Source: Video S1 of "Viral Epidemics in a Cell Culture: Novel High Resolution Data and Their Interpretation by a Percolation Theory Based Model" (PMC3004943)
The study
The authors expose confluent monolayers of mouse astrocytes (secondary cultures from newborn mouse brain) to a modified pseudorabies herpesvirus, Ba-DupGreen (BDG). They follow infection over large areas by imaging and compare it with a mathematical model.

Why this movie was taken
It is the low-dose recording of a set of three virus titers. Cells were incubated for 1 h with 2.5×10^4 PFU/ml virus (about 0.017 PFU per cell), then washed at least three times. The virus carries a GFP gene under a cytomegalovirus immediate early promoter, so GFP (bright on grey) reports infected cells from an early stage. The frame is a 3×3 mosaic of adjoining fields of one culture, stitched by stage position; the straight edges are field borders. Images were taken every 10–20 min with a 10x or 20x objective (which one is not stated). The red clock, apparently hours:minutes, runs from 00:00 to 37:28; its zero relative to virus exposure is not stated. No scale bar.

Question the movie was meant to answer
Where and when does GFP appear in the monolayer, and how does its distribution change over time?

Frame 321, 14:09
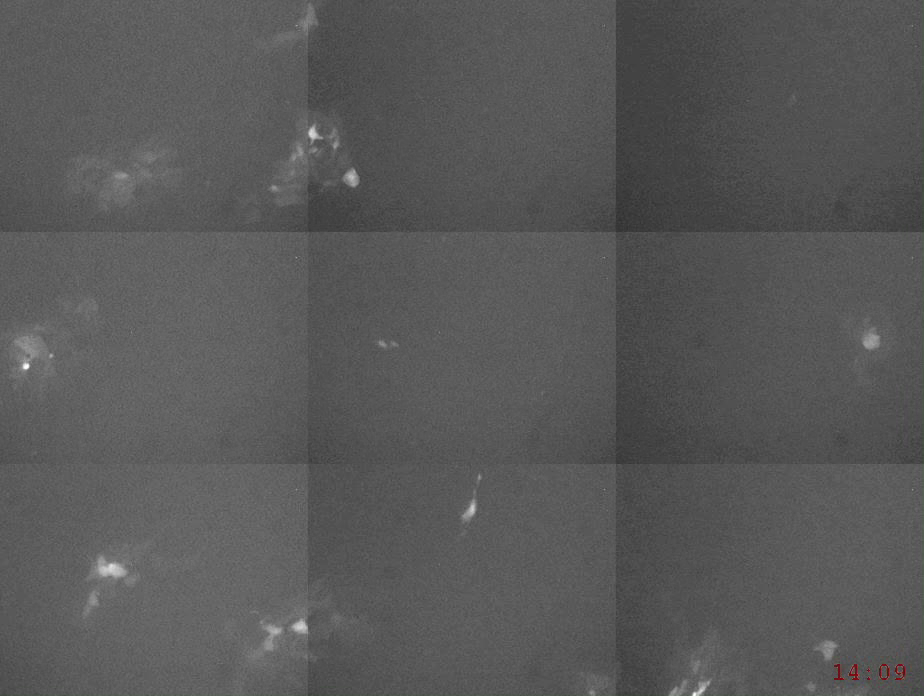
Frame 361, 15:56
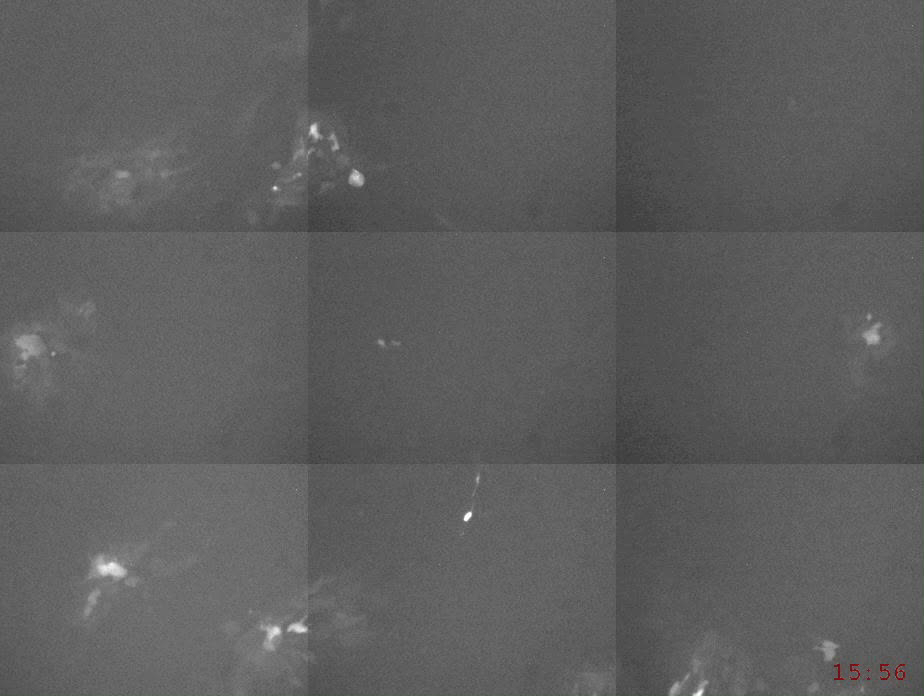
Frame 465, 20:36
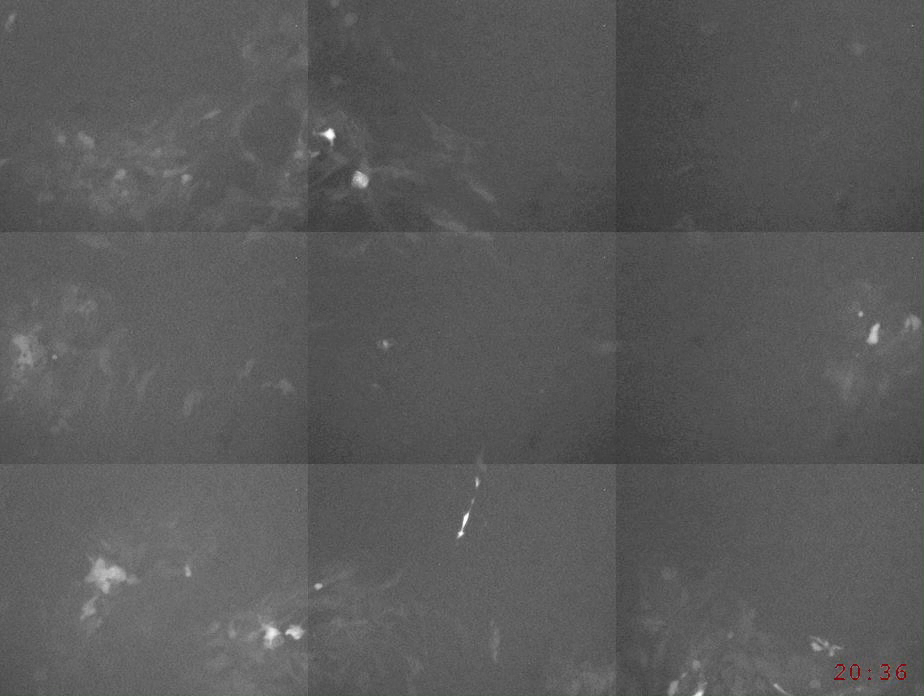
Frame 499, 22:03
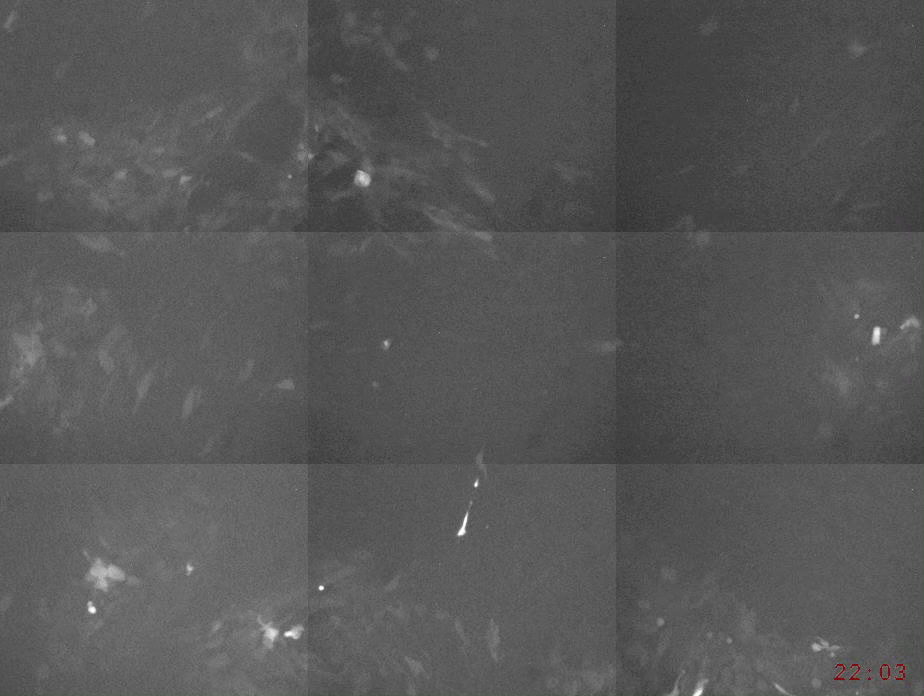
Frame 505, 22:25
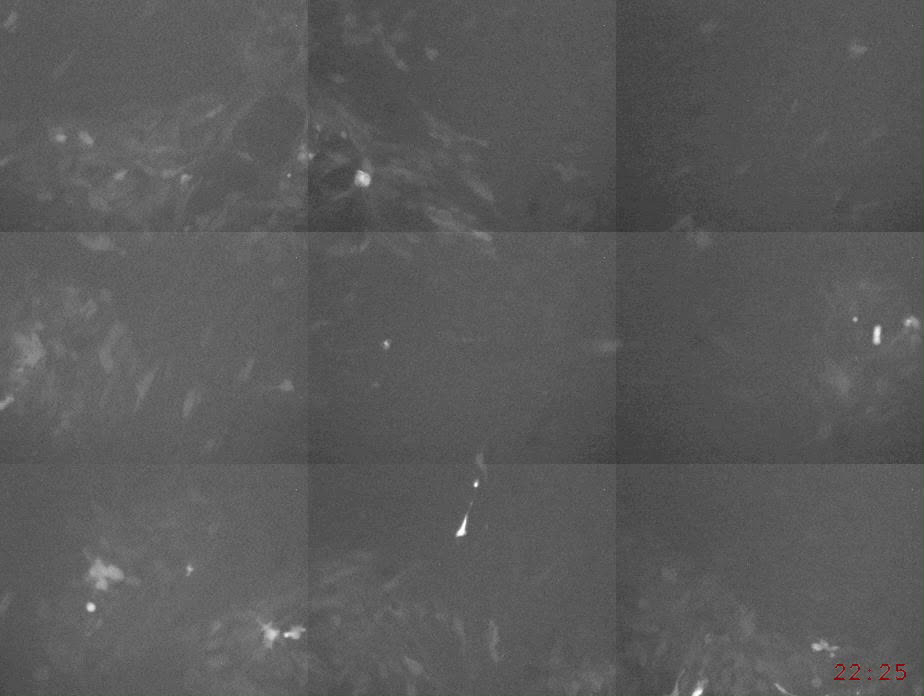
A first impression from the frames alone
A probably dead, adherent body moves steadily away from the cleared core, as if the surrounding sheet were retracting. Seen: from about 14:09 the bright body keeps its shape and creeps away from the cluster centre, while the area on its inner side becomes a dark, sharply bounded patch. Between 20:36 and 27:09 it shifts visibly, while a faint body below the central cell holds its place, which argues against stage drift, although the two lie in different mosaic fields. Known: a confluent sheet is under tension, and plaques can open when killed cells lose adhesion. Inference: the body could be a passive marker carried on the rim of a hole that opens by retraction of living neighbours as well as by cell death. If so, plaque area would partly measure mechanics and not only killing.

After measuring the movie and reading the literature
Bright speck drifts beside an infected cell cluster
One bright particle, present from the first frame and apparently not counted as infected by the authors, tumbles and then drifts slowly outward, for some hours in step with one strand at the border of an infected cluster; whether anything pulled on it was not tested.

Nothing in this movie can test tension: there is no phase contrast, bead or inhibitor. What can be tested is whether the body moves with its neighbours, and that answer is mixed.

One bright body lies beside the upper cluster. It is saturated in the first frame, and Video S6, apparently the authors' map of this mosaic, places no tag on it before about 11 h. It drifts up and left for nine hours, jumps about 14 px around 10 h, lies elongated until 13 h and then becomes compact again. I infer a loose particle or dead cell that tumbled. So the reader's 'keeps its shape' and 'steadily' are wrong for the whole record, although the slow rightward creep after 14 h is right: 8.7 px by 20 h, 7.9 px by 27 h, then 3 px. Two other strands in the same field shift less than 2 px over 20-27 h, so this is not stage drift.

The one strand just above the body moves 5.4 to 9.4 px over 20-27 h, against 7.8 px for the body, and it is not the body's halo. A structure across the dark slit moves the opposite way. That favours a local gap. Yet at 17-20 h the strand moves two to three times as far as the body, and one in ten patches anywhere in the mosaic moves at least 7.4 px in six hours. A chance match remains possible.

Is the sheet retracting? Patches nearest the core move outward by 3.35 px (n=14), and patches well to the left also move outward (n=19). Those to the right do not (n=25), the lower rim strand is fixed, and the pooled outward motion is at the 83rd percentile of arbitrary centres. Several right-hand ridges still move right by 3 to 7 px, noisily. Sheet-wide retraction is not shown and not excluded.

The patch held GFP signal until about 24 h and then faded. It kept darkening after the rim had nearly stopped, so loss of GFP-positive cells explains most of its appearance; bare substrate is untested.

The only comparable body in another movie (S2, 1 of 1) wanders, then stays still with no dark core beside it.

The source paper reports nearly immobile cells and does not mention the body. Vaccinia work already attributes plaque clearing partly to lost adhesion and migration (PMC2794559). What is left is one anecdote, seen but unexplained.

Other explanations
1. Outward retraction of the surrounding sheet carries the body (about 20%). For: radial displacement over 20-26 h is +3.35 px at 25-50 px (n=14) and +1.76 at 80-120 px (n=31); patches left of the core at x 200-260 move outward (median dx -4, n=19); above +2 (n=15); some right-hand ridges move right. Against: only +0.36 at 50-80 px (n=26); right-hand patches 0 (n=8), -3 (n=5), -2 (n=12); left-near 0 (n=9); pooled 25-80 px +1.41 is at the 83rd percentile of 355 overlapping centres, so not exceptional; lower rim strand fixed. Evidence is mixed and too sparse to exclude a weak outward shift.
2. The body wanders or slides by itself, and the match with the strand is chance (about 30%). For: early drift, jump, tumbling; S2's body wanders without a hole; out of step at 17-20 h; 7.4 px shifts are common. Against: similar net shift 20-27 h and slowing at about the same time.
3. Motile living cell or phagocyte (about 5%). For: directional motion. Against: abrupt flip, lasting brightness, stall, no early tag. Not tested by any marker.
4. Registration drift (about 1%). Against: two strands in the field within 2 px.
5. For the patch only: a GFP-negative area outlined by newly positive neighbours (a partial cause, about 35%). For: its level falls to that of other GFP-dark ovals. Against: it held GFP signal at 16-24 h that vanished.

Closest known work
PMC2794559 (passages opened): vaccinia plaques filmed in BS-C-1 monolayers for 48 h; central clearing attributed to loss of cell-cell adhesion and virus-induced migration, with contraction at the front, depending on F11. Same: clearing can be partly mechanical. Differs: virus, cell type, large effect, genetic test. Left as new: only the anecdote of one particle beside one pseudorabies cluster in astrocytes.
PMC9257086 (passages opened): bacterial infection; uninfected cells protrude toward and squeeze infected ones, the opposite direction.
PMC13469578 (abstract only): spontaneous holes in monolayers, no virus.
PMC5686157 (abstract only): mouse cytomegalovirus M25, rounding and plaque formation.

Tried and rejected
- Unmasked patch tracking: suggested near neighbours move right with the body (field median +1.4, IQR -1.8 to 5.9), but patches overlapped the body. Masked and checked in both directions in a check (a check printed nothing).
- Half-level rim position: moves 4-8 px at y 162-172, 188-198 and 198-210 between 20-23 and 27 h, in the same direction as the body. This speaks for an outward rim, but contrast rises meanwhile and biases it. The y 210-224 band is unstable.
- Ridge at y 130-142, x 363: +10.9 px over 20-27 h, but it merges with its neighbour before 22 h; not used.
- Far end of the inner ridge (317 at 37 h) and the y 148-154 rim band: probable ridge switches.
- Ratio images: old body position leaves a false hole; replaced by a fitted flat field.
- Claim in my first version that cells a short distance away 'barely move': withdrawn, since several ridges move 3-7 px.
- Sizes in micrometres: pixel size not stated.

